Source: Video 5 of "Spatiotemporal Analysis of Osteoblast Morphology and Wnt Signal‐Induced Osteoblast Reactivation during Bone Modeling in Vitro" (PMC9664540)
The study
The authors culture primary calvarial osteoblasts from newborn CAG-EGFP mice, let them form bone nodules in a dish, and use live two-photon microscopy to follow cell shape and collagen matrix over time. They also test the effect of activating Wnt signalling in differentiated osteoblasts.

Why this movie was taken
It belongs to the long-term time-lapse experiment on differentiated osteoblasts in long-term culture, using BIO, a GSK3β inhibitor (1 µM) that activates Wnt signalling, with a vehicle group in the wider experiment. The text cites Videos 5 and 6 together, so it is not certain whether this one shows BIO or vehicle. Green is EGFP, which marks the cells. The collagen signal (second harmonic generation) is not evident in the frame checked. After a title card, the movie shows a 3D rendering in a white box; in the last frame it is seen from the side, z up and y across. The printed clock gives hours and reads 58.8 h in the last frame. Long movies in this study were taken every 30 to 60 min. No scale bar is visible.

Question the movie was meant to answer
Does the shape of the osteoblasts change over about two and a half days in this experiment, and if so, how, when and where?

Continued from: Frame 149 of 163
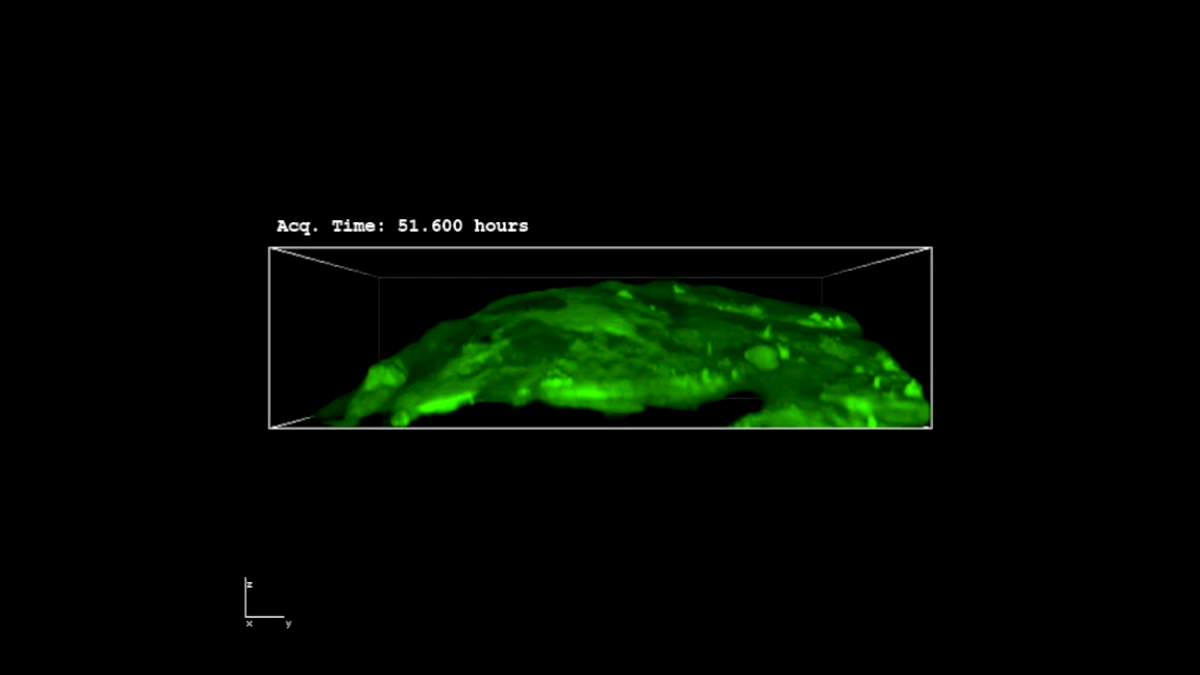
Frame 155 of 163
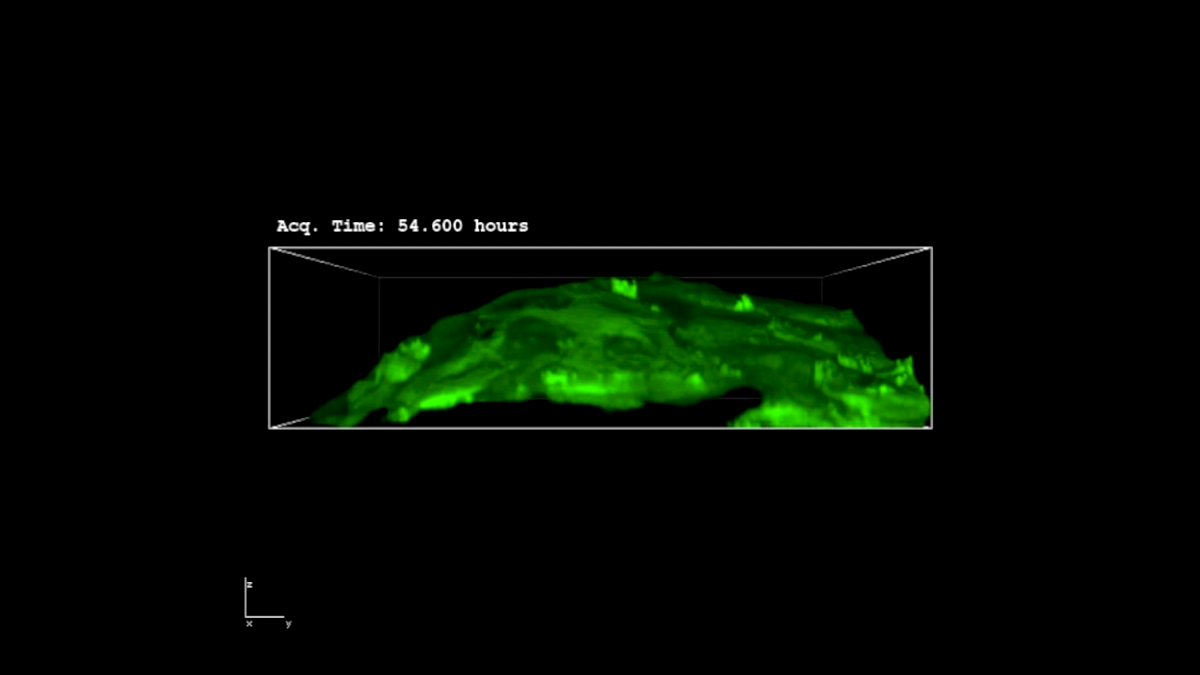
Surface osteoblasts keep changing one by one while the nodule's dome holds. The large body on the opposite flank turns from an oval into a smooth, rounder shape by 52.8 h and is gone by 53.4 h. It was probably a cell rounding up and detaching, or a swollen dying cell that burst; passing debris remains possible, and no daughter cells are visible.

A bright cluster near the summit appears by 53.4 h and is taller and pronged at 54.6 h, when a second stands farther along that flank and jagged projections rise at its edge. These cells are probably retracting or blebbing, though vertical optical stretch exaggerates their height.

On the near flank, the bright cell or group above the foot lengthens upslope, with a jagged leading end by 54.6 h. This fits spreading or migration and weakens my suggestion that it was simply contracting. Below it, the knobbed extension becomes blunter. The band and its elongated neighbour largely persist, so these changes remain local.

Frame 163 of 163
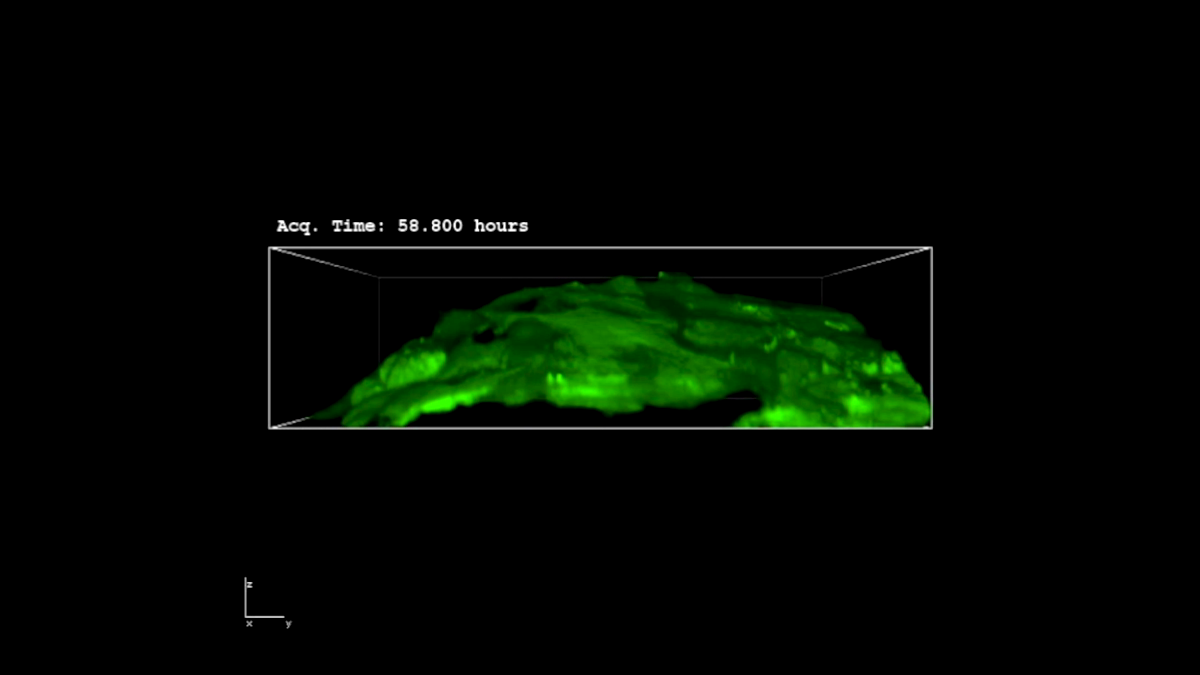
The covering osteoblasts pull apart on the near flank while the nodule keeps its dome. After no change to 55.2 h, probably a repeated volume, the small long-standing gap there widens at 55.8 h into a dark hole that persists to 58.8 h, when its darkest part covers several times the area it had at 50.4 h. By 57.0 h a dim strip nearer the summit also gives way to a dark opening. Cells between them remain as strands, suggesting tension across weakening contacts, though cell loss is possible. The gap sits where it was first distinct at 7.8 h, so this is an old weak place giving way.

The bright cell or group above the foot shortens to a compact oval at 57.6 h but is longer than at 54.6 h by 58.8 h, with its upslope end farther along. It thus extends and draws in by turns with a net upslope advance, which fits spreading or slow migration better than contraction. The pronged summit cluster is gone by 55.8 h, and the opposite flank's jagged projections give way to lower, rounded bodies, consistent with flattening, rounding or death.

Over 58.8 h, most surface cells stay flat and elongated; shape changes are local, asynchronous and often reversible. Without the treatment identity and a matched control, they cannot be attributed to Wnt.

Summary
Osteoblasts in a bone nodule form an adherent EGFP-filled sheet over a dome, probably supported by collagen matrix that this movie does not show. The dome persisted for 58.8 h while the covering cells rearranged. At 0 h the layer was almost continuous, with two small pits below the summit, and most cells looked flat and elongated. Rounded bodies came and went; one probably crossed the flank in both directions between 7.2 and 10.2 h, too fast for crawling. One flank formed ridges at about 21–25 h, which softened by 28.8 h. A small gap on that flank, distinct from 7.8 h, waxed and waned and tore into a dark hole at 55.8 h. A larger dim patch below the summit was nearly covered at 33.6 h and reopened by 37.8 h; a round gap toward the opposite flank was closed by 45.6 h. In the bright band, one cell or cluster broke up and dimmed between 45.6 and 51.6 h while its neighbour barely changed.

Lasting change underlies these events. Compared with 13.8 h, the layer at 58.8 h is more lobed and broken; unevenness of the EGFP signal, corrected for its slow overall dimming, is about a quarter higher in the last ten hours than in the first fourteen. The lower near flank also stands higher, by roughly a tenth of the imaged depth, while the dome's top there hardly moves. Shifting tension, adhesion and cell loss could explain this, but none was measured. Outward spread and retraction at the foot are doubtful because the volume shifted.

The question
Partly. The osteoblast layer does change shape. Early changes are mostly local and brief; from about 30 h thicker lobes, compact bodies and widening holes accumulate, mainly on the near flank and along the cut edge. Frames 73, 126, 131 and 163 show the progression from a fairly even sheet to a lobed one; the notes on frames 149–155 cover single-cell rounding and loss. Many surface cells still look flat, and no uniform change to another shape is evident. In Video 6, cited with this one, many surface cells become discrete rounded bodies by about 42 h and large gaps follow, a more widespread change than here. Neither movie names its treatment, so the difference cannot be assigned to BIO or vehicle, and BIO also inhibits JAK/STAT signalling (PMC13025603). Cell outlines are mostly unresolved, so shape was not measured cell by cell, and Wnt's role is not answered.

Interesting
1. The hole in the near flank opens where a small gap had been since 7.8 h, almost vanishing at 23–24 h and narrowing at 51.6 h (frames 61, 73, 126, 149, 163). This could mark weak adhesion, locally high tension or uneven matrix beneath. Confidence is high for the recurring place and low for the cause. Test with cadherin and collagen imaging, laser cuts to measure recoil, and myosin inhibition.

2. Neighbouring cells in the bright band behave differently: one fragments and dims while the other persists (45.6–51.6 h). This could be selective death, a normal fate for some osteoblasts, or phototoxicity. Confidence is moderate for the difference and low for death. Test with a caspase reporter, a membrane-integrity dye and lower-dose or unilluminated controls.

3. A bright group above the foot extends upslope by 54.6 h, shortens at 57.6 h and is longest at 58.8 h, with a net upslope advance. It could be stepwise spreading, slow migration or a growing clump of rounded cells. Confidence is moderate for the advance and low for its nature, because it may be several cells. Test with sparse membrane and nuclear labels, imaging every few minutes with a fixed positional reference.

